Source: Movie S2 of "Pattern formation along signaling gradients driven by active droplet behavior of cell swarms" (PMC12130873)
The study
Dictyostelium amoebae are spotted on a lawn of their food bacteria (Klebsiella) on agar. They feed and clear the lawn as an advancing band, the "feeding front"; cells without bacteria starve and can enter development. The authors combine macrophotography, light sheet imaging and modelling to ask how cells move and organise along the food gradient.

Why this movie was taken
It is part of the basic description of the feeding front, at a higher frame rate and smaller field than the first movie. The text treats it as wild type (probably AX2; strain not given in the caption). USB-microscope macrophotography with no fluorescent markers, so colours and brightness are only illumination and reflection. Top: wide view. Bottom: close-up, apparently of the yellow box. Clocks appear to be h:min; the top starts at 00:00 and the close-up at 07:54 (perhaps held until the top catches up; unsure), both ending at 53:14. Scale bars 500 µm.

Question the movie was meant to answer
How do the cells at and behind the feeding front become arranged, and what happens to them over about two days?

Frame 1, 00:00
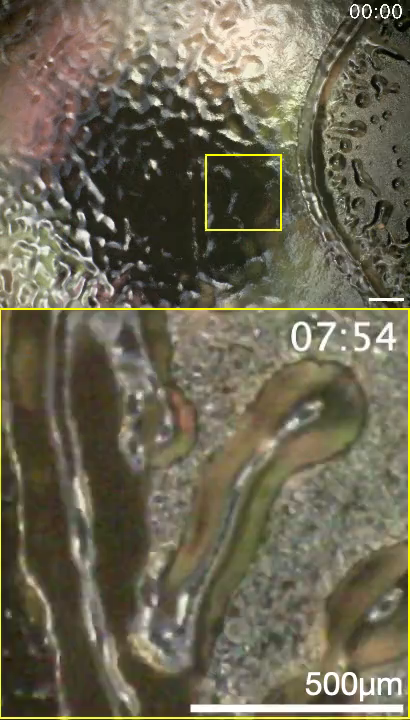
Dictyostelium amoebae are eating their way across a Klebsiella lawn. Each cell crawls, engulfs bacteria and divides. In other work, bacterial cues such as folate attract feeding amoebae, while starvation switches cells towards cAMP signalling, aggregation and fruiting-body formation. The colony therefore creates its own food gradient: supply lies ahead, depletion behind. The movie asks how cells become organised along that gradient, and which ones advance, stay behind or develop.

At 00:00 the feeding front is probably the thick, continuous curved ridge. It bulges towards the rough, wet surface that I take to be uneaten lawn, so it should advance in that direction, although one frame cannot show motion. On its concave side, separate rounded and finger-shaped masses sit on a flatter surface, as expected if the front leaves cell groups on largely cleared ground. The boxed area still lies ahead of the ridge.

The close-up is already at 07:54, so it shows a later state. Smooth bands now lie beside a finger roughly 200 µm wide with a rounded end, surrounded by granular ground that may hold scattered amoebae. The compact outline suggests cohesive multicellular groups, perhaps trailing from the front or breaking off it. Without markers, leftover bacterial slime remains possible, and nothing here establishes that these groups have entered development.

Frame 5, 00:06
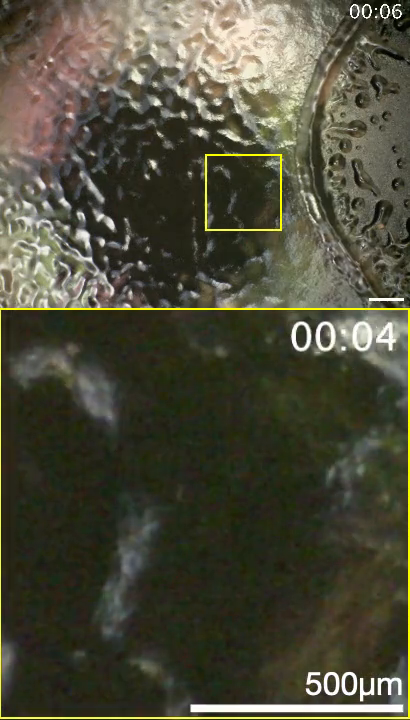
The feeding amoebae are probably still engulfing bacteria at the ridge, but the front has not visibly advanced in six minutes, and the rounded and finger-shaped groups behind it are largely where they were. Growth and crawling reshape a dense front over hours, so this stillness does not mean the cells have stopped.

The close-up's jump is not biological: its clock now reads 00:04, so the 07:54 view was out of sequence and the close-up was not simply held until then. The boxed area is still dark, probably uneaten lawn, with no discrete cell groups. If the field is fixed, the front must cross it within eight hours and leave granular ground and compact fingers. Taking the smooth bands in the 07:54 view as the front, it would cover roughly 1 mm, or about 2 µm per minute. That is only some 10–15 µm over this interval, too little to resolve here.

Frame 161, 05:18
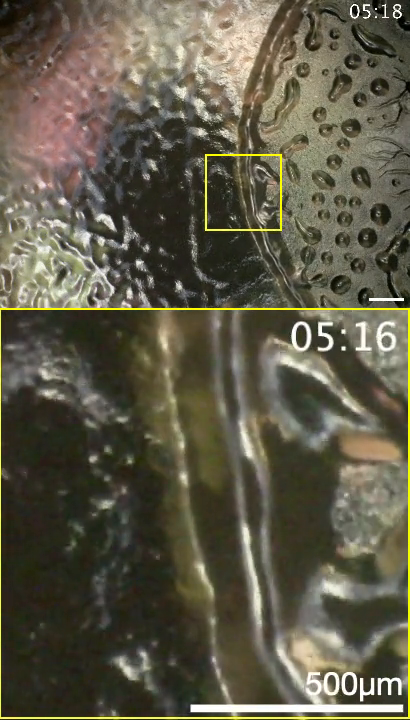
The front is eating its way steadily into the lawn. It enters the boxed area at around two hours and moves at about 2.5–3 µm per minute, slightly above my earlier estimate. Single amoebae can crawl faster than this, so the pace is probably set by how fast bacteria are consumed, with cells following the edge of the food they deplete.

The advancing band keeps its order: a thin leading edge, then a ridge about 130 µm behind. The ridge is probably the crest of a multilayered swarm, since light-sheet movies from the same study show a single hump of cells whose crest lies at a similar distance from its edge. They also show bacteria brightest and banked up where they meet the cells, so the hazy strip ahead is more likely heaped lawn than thinned lawn, though early invaders are possible.

From about 04:30, finger-like masses trail the ridge with granular, cleared ground between them. Farther back lie many separate rounded mounds, supporting the idea that the band sheds cohesive groups, perhaps rounding up through cell adhesion and surface tension. Farthest behind, fine branching lines now appear; they resemble aggregation streams, suggesting that the longest-starved cells have begun cAMP-guided development.

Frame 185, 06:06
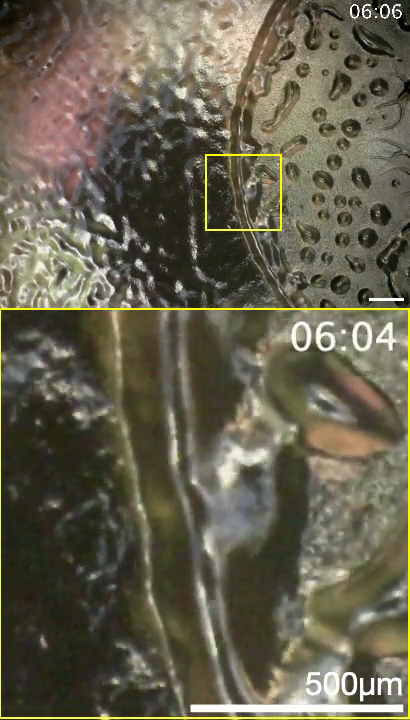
The front keeps eating into the lawn at about 2.5 µm per minute, and the thin edge and ridge stay roughly 120 µm apart, so the band travels as a unit. Its rear does not keep up: the smooth layer between ridge and granular ground widens locally from about 150 to 230 µm, while more cleared ground is exposed. The swarm is therefore lengthening because its back lags its front; whether it also gains cells cannot be told from above.

From about 05:34 that layer changes at the base of the upper finger. A pale patch spreads along the back of the ridge, probably where the surface dips or thins, and the finger rounds into a closed teardrop, its link to the front apparently narrowing. This looks like a cohesive mass starting to pinch off, and similar disturbances appear elsewhere along the band. Detachment is not yet shown, and tilted-surface reflections could exaggerate the patch.

Mounds farther back barely move, so they are being left behind. The branching lines fade to a few arcs, compatible with streams drawing in, though their centre lies out of view.

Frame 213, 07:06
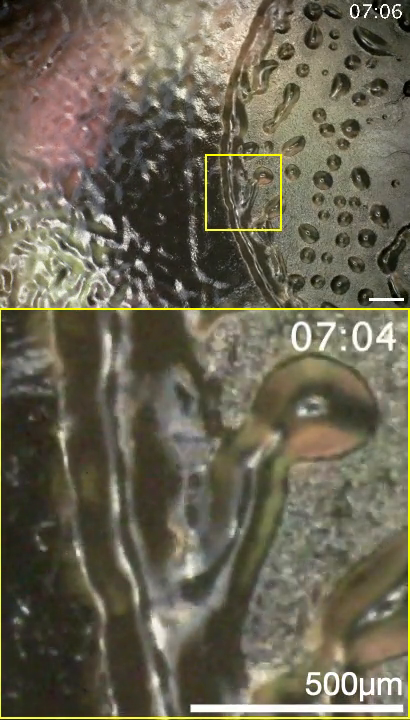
The front sheds a cell group by splitting the layer behind its ridge. The pale patch becomes a dark, bright-rimmed opening by 06:16, then lengthens along the front from about 280 to over 500 µm. The strip behind it narrows into a strand about 100 µm wide. That strand still runs from the rounding teardrop back to the front, giving a tadpole-like shape. This revises my earlier view of a link simply narrowing: the layer itself opens first, and the group is still attached.

The thin edge and ridge keep advancing together at about 2.6 µm per minute, while the head follows at less than 1. The layer is therefore probably stretched until it gives way, while adhesion and surface tension round up what is left. Active crawling of cells into the head could also contribute, and whether the opening reaches bare agar is unclear.

Older mounds stay put, and the last stream-like arcs have disappeared.

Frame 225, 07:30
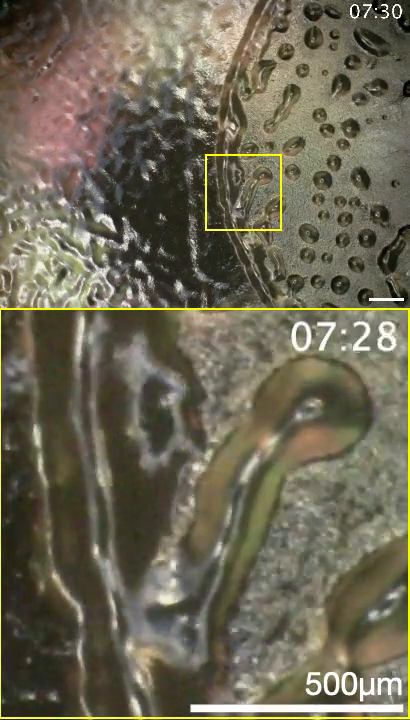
The cell group has lost its upper link to the front and is now held mainly by its tail. At 07:04 pale, thinned material still joined the neck region to the layer behind the ridge. By 07:16–07:22 that bridge has become a gap with the same granular texture as the ground behind, so the split now appears to reach cleared ground. A thin seam higher up disappears, leaving a separate, irregular hole within the layer. Meanwhile a pale, dark-centred opening works along the tail's base, where attachment probably persists.

The edge still advances at about 2.6 µm per minute and the ridge at slightly over 2, while the head barely moves. This supports stretching and rupture of a layer left behind by cells following food. The upper tail thickens into a smooth finger, probably as adhesion and surface tension draw it into a compact shape, although inward crawling is also possible. A similar rimmed opening farther along the front suggests repeated splitting; older mounds stay put.

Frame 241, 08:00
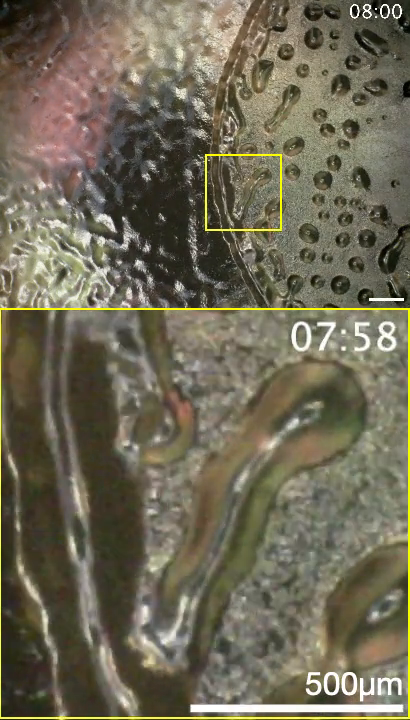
The layer behind the front is now breaking up in a second place. The hole noted earlier lengthens and opens onto granular, cleared ground, and its rear wall becomes a strip whose lower end frees itself almost entirely from the layer. By 07:58 that end has curled into a rounded hook, while the strip still runs on up along the layer. This recoil after losing support fits a cohesive, tension-bearing mass of cells, although active crawling could also curl it.

The first group is still not free. Cleared ground extends down between its tail and the layer, and the opening at the tail's base widens until about 07:40, then shrinks as smooth tail material extends towards the base. Only a short, thinned attachment seems to remain there, so cells or slime are probably being drawn into the finger.

Edge and ridge advance together at roughly 2 µm per minute, somewhat slower than before, while the head creeps at about 0.5. That difference probably keeps pulling the layer apart.

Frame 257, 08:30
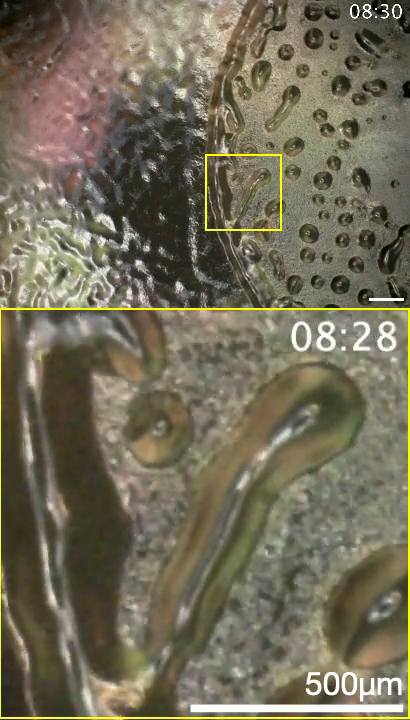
Within the close-up, the front releases its first complete cell group here, and it comes from the second strip rather than the tadpole. The curled hook closes on itself by about 08:10, becoming a rounded mass joined to the strip by a neck. That neck thins to a thread by 08:22 and has parted by 08:28, leaving a mound about 150 µm across. Closing, rounding and pinching off look like a liquid-like, cohesive mass whose surface tension takes over once its support is lost, although neighbouring cells crawling inward could help. The mound resembles the older ones and already stays put, so those probably formed by shedding too. They should not need cAMP aggregation: in a companion movie of the study, colonies lacking the adenylyl cyclase ACA leave similar mounds.

The ridge still advances at a little over 2 µm per minute. Where the layer has been freed, its rear margin now follows at a broadly similar pace, keeping it roughly 160 µm wide. The tadpole remains tethered: its head scarcely moves while the tail evens into a longer finger, reaching a pale, probably thinned patch at its base.

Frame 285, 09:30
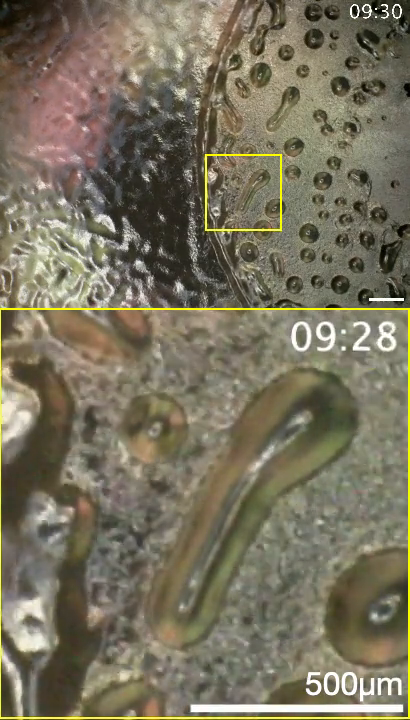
The tadpole-shaped cell group finally breaks free, completing the shedding that began around 05:30. Its tail still tapers to the layer at 08:46, but by 08:58 has parted and formed a blunt, rounded end, with granular ground beyond. After this quick change, the group hardly shortens, remaining a finger about 750 µm long for the next half hour. Surface tension probably rounds the severed end, but adhesion to the agar or internal stiffness must slow further rounding, so the liquid-like picture is incomplete. The smaller mound also stays put.

A third split follows the earlier pattern. A pale patch appears just behind the ridge by 08:40, gains a dark centre by about 09:00, then spreads along the front. By 09:28 it leaves a strip under 100 µm wide, rounded above and held there only by a narrow neck. With the ridge still advancing at roughly 2–3 µm per minute, repeated stretching and rupture of cells left behind remains the likeliest explanation.

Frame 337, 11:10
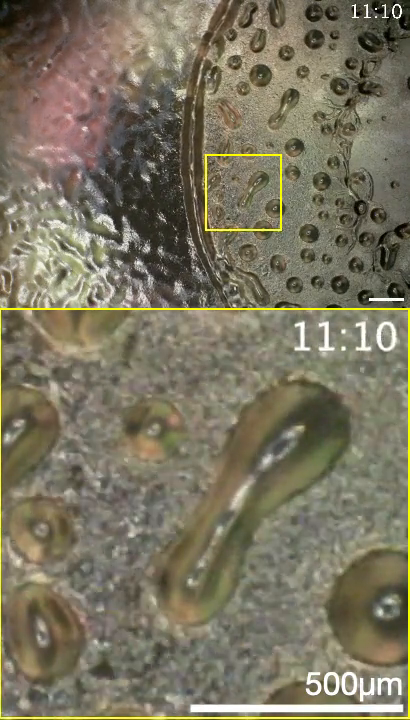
The third strip does not leave the front as one finger but breaks into three groups. By 09:46–10:16 it bulges and narrows along its length. The middle bulge is still tethered towards the front at 10:34, but it has rounded up by 10:52 and is a clear mound by 11:10, with an oval on either side, about 220 µm apart. Regular beading like this fits a capillary-type instability in a cohesive cell mass, although amoebae crawling into local centres could also produce it.

The freed tadpole shortens by roughly 100 µm while its tail end swells and a waist forms. It is therefore still relaxing, slowly, and might divide again.

Meanwhile the edge and ridge move out of the close-up at about 2.5 µm per minute. Roughly 2 mm behind them, starving cells begin to aggregate. Branching lines, probably cAMP-guided streams, spread between older mounds from about 10:36. Several lead into a dark ring that forms where a small mound had lain, and others into a second dark body. Two larger mounds beside the ring have shrunk and one trails a curved line towards it, so shed mounds may be giving up cells as well as seeding a collecting point.

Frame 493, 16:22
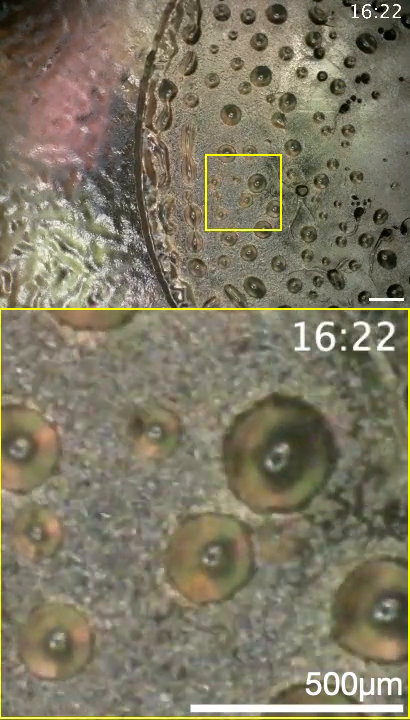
The freed tadpole divides into two mounds, as its waist suggested. It pinches into a dumbbell by 12:04, its neck thins slowly to a bright point by 14:40, and the halves have parted by 15:40, becoming round mounds about 260 and 210 µm across. Rounding only after separation fits a viscous, cohesive mass driven by surface tension, though cells crawling into two centres could look similar. The smallest mounds shrink somewhat, perhaps by compaction or by losing cells.

The front advances about 700 µm (roughly 2.2 µm per minute) and now sheds long strips parallel to itself, which are breaking into beads.

Farther back, the stream-fed ring becomes lobed by about 14:20 and splits into several dark, compact bodies by 15:18–16:22, probably because one large aggregate gives rise to several organising tips. A second aggregate does the same. Just behind the boxed area, new streams converge on a small ring that appears after 13:16 on ground without a mound, so collecting points need not be mounds. The granular ground facing it turns patchy, probably as scattered starving amoebae gather. Streaming has shifted forward with the front, staying a little over 2 mm behind, as expected if time since starvation sets its start.

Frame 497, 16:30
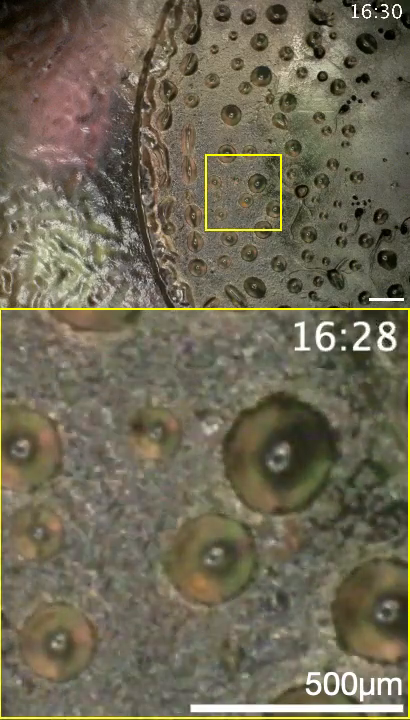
Starving cells are gathering on the ground beside the largest mound, but the mound itself does not clearly change in these six minutes. On the side away from the front, dark clumps in the granular ground rearrange into a small loop, probably as amoebae clump and leave bare patches. The mound's scalloped edge was already there before the interval, and its diameter stays near 260 µm. It looks darker, but the whole field darkens by about 13% in one step between 16:22 and 16:28, so this is a lighting or exposure change rather than development. Any exchange of cells between ground and mound is too small to see, and single cells are not resolved.

The smaller mounds nearer the front keep smooth rims, and a faint pale patch between the two halves of the old tadpole persists without growing. The ring behind the box remains a stream-fed centre. The front moves only slightly, as expected over minutes, and the strips behind it remain beaded.

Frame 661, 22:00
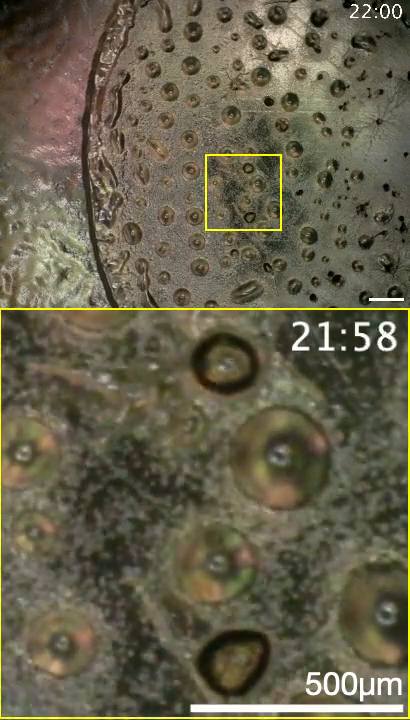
Starving amoebae now build new aggregates on the ground between the shed mounds, as at the ring behind the box, so the mounds are not the main collecting points here. Below the middle mound, a faint patch at 17:22 becomes a ring by 19:16 and then a dark-rimmed body about 170 µm across. A second follows near the largest mound from about 18:22 and is ringed by 21:04. The ring behind the box has since compacted.

The surrounding ground darkens into bare-looking patches, spreading towards the front, and faint streaks run to the aggregates, as expected if scattered cells leave in cAMP-guided streams. One small mound deforms by 20:10 and nearly vanishes, probably giving up its cells. The largest shrinks from about 260 to 230 µm and regains a smooth rim, so net uptake looks unlikely. The surviving mounds may starve later. Retained food is one possible reason, but light-sheet movies from the same study show little bacterial signal in groups soon after release.

The front advances at about 2.1 µm per minute, with aggregation again just over 2 mm behind.

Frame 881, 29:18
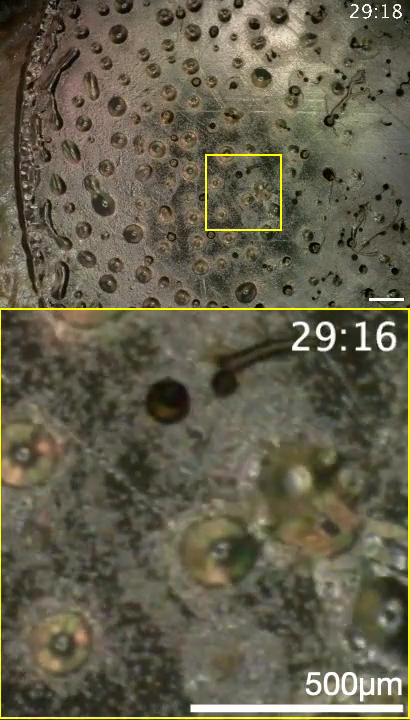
The starving aggregates reach the migrating slug stage, confirming that the ringed bodies had entered development. The lower one fills in and contracts to a dark body about 90 µm across by 25:40, then elongates into a slug by 26:52. It crawls in a curve to about 600 µm from its origin, leaving a pale trail that is probably slime, and stops beside the upper aggregate. From 28:34 its front swells as its tail is drawn in, and by 28:58 it is a compact ball about 100 µm across, probably preparing to culminate. In slugs generally, cells move collectively behind an organising tip.

The upper aggregate wrinkles and divides into two unequal bodies by about 26:00. The larger one stretches out from 28:10, and it is the slug crawling away at 29:16, leaving the smaller body behind.

Large shed mounds now start to change too. Ground beside the rightmost mound turns bright and rough from 25:40, and that mound shrinks. The largest becomes ridged by 26:52 and collapses into an irregular, lobed mass by 29:16. This fits delayed starvation, with cells perhaps leaving to aggregate, though internal reorganisation could also break it up. Mounds nearer the front remain smooth.

Farthest back, dark balls on thin threads are probably fruiting bodies. The front still advances at about 2 µm per minute.

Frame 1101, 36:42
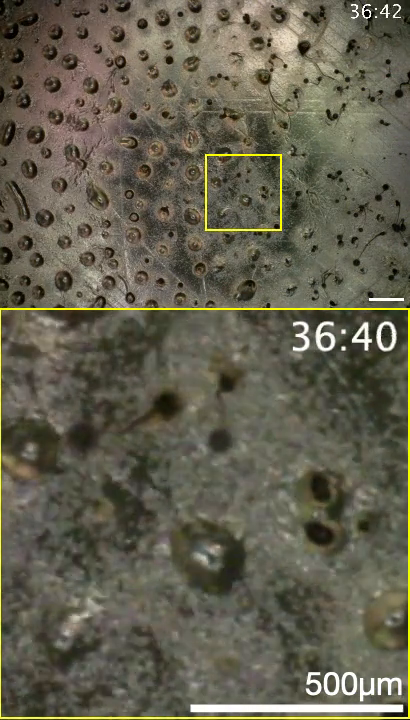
Two compact bodies complete development by culminating into fruiting bodies: the larger is the rounded-up slug from the lower aggregate, the smaller the part of the upper aggregate left behind when its sister slug crawled out of the close-up by about 30:00. Both elongate at 30:34, and by 32:58 each has pushed a rounded head out on a thin stalk. The heads blur as they rise, then barely move after about 34:10, so most of the ascent takes under four hours. In culmination generally, prestalk cells form the stalk and lift the prespore mass.

The large mound that collapsed reorganises into an aggregate. One lobe curls into a dark ring from about 29:50, taking in the other lobe and pale, stream-like strands reaching it from the side, and is about 170 µm across by 31:46. By 34:10 it has become three unequal compact bodies that then separate, probably because several tip organisers divide the mass.

Its neighbours follow asynchronously. The lower mound roughens and shrinks from 35:22, and the middle mound's rim darkens from about 36:00. Delayed starvation fits, and mound size could help set the timing. The front leaves the field at about 33 hours. Behind it, branching streaks appear around one mound while others nearby stay smooth.

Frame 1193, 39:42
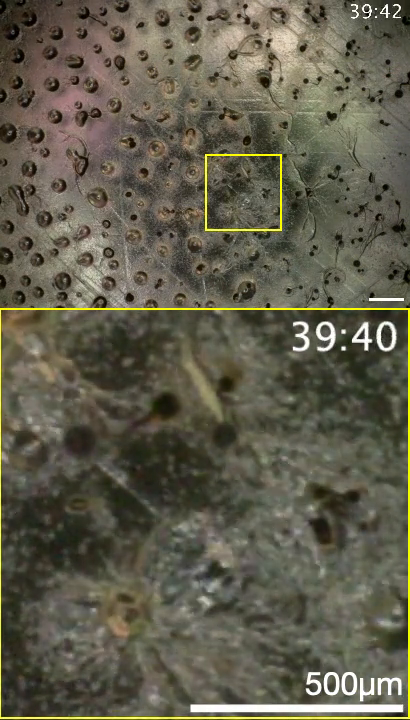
Starving cells from the shed mounds disperse and then re-aggregate, starting a second round of development in the close-up. The middle mound's rim breaks at about 37:40, and within an hour the mound flattens into a rough patch. The lower mound keeps a wrinkled outline until about 38:10 before it also breaks up.

Between them a new centre appears by about 38:30, and by 39:40 it is a lumpy body about 100 µm across with radiating streams. One stream curves around the middle mound's remains. Cells are probably leaving the mounds and following relayed cAMP, consistent with the dark, bare-looking ground opening nearby. So dispersal is a second fate beside the largest mound's reorganisation. A thick pale strand, probably another stream or a slug's trail, also enters past the older fruiting bodies.

The largest mound's compact bodies become elongated and angular, probably entering slug formation or culmination. Just behind the box, faint branches thicken into long streams meeting at one centre, suggesting recruitment over a millimetre or more. The mounds at the box's side edges break up too, while many farther forward stay smooth, as delayed starvation predicts.

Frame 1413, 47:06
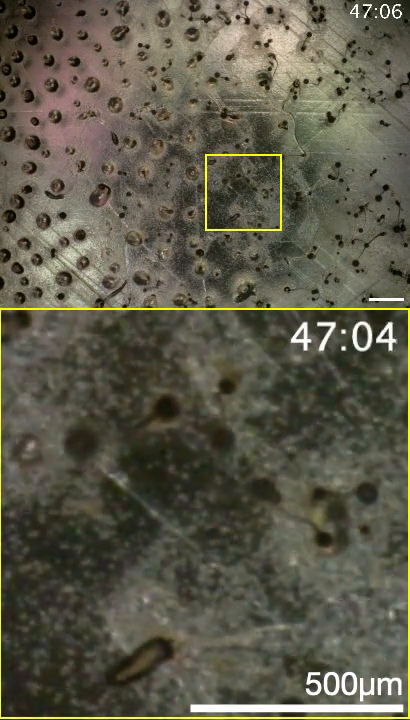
The new centre recruits cells from a disintegrating mound and develops into a slug, the clearest support yet for dispersal followed by aggregation. By 40:58 it is a dark ring about 130 µm across, and by 42:10 a thick stream curves into it from the bright, rough remains of the rightmost mound. These cells are probably following cAMP relay. The stream thins after 44:34 as the ground opens up, suggesting that the supply is running out.

Meanwhile the ring lengthens and fills in, becoming a compact body by 44:34. It looks shorter at 45:46, perhaps because it stands up as a finger seen partly end-on, and at 47:04 lies as a slug about 180 µm long, having moved only slightly so far.

The largest mound's compact bodies culminate by about 43:20; one carries its head some 150 µm sideways on a thin stalk. A shed mound can therefore complete development largely in place. Streams behind the box fade as their centre compacts. Many mounds nearer the front remain smooth, consistent with delayed starvation, yet slugs already crawl among them, so development there does not advance as one sharp front.

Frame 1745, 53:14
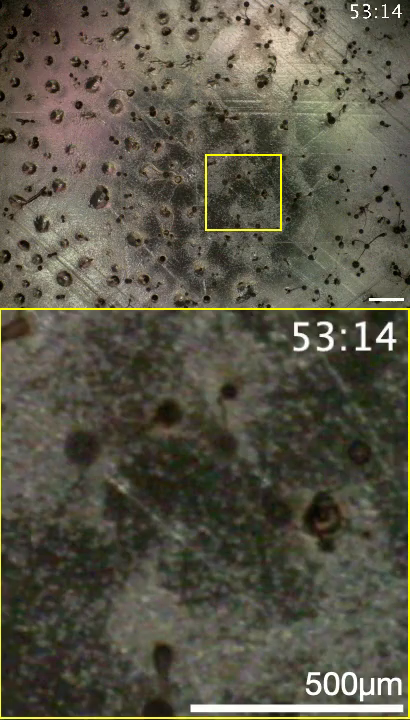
The slug formed from dispersed mound cells culminates, completing the second round of development. It shortens and blurs by 48:10, probably standing up, lies along a new direction by 49:16, then by 50:46 narrows into a stalk leading to a dark, probably raised head at the field's edge. The older fruiting bodies persist, although one head beside the largest mound's remains swings almost 100 µm, probably as its slender stalk leans.

At the base of that cluster, pale material becomes a glinting ring by 50:46, then a dark, coiled body by 52:34. Leftover cells may be aggregating late; elsewhere up to 15% of starved cells stay out of aggregates (PMC4184345). A third body that never culminated, or a sagging spore head, could look similar, so I am less sure that all of that mound's bodies culminated.

Forward of the box, more mounds shrink or deform, streams meet among their remains, and slugs continue to crawl nearer the front. Many rounded mounds persist there, so development broadly follows the front, but with much variation between neighbouring mounds. Shed groups thus seem to act as temporary cell reserves, some developing in place and others dispersing to re-aggregate.

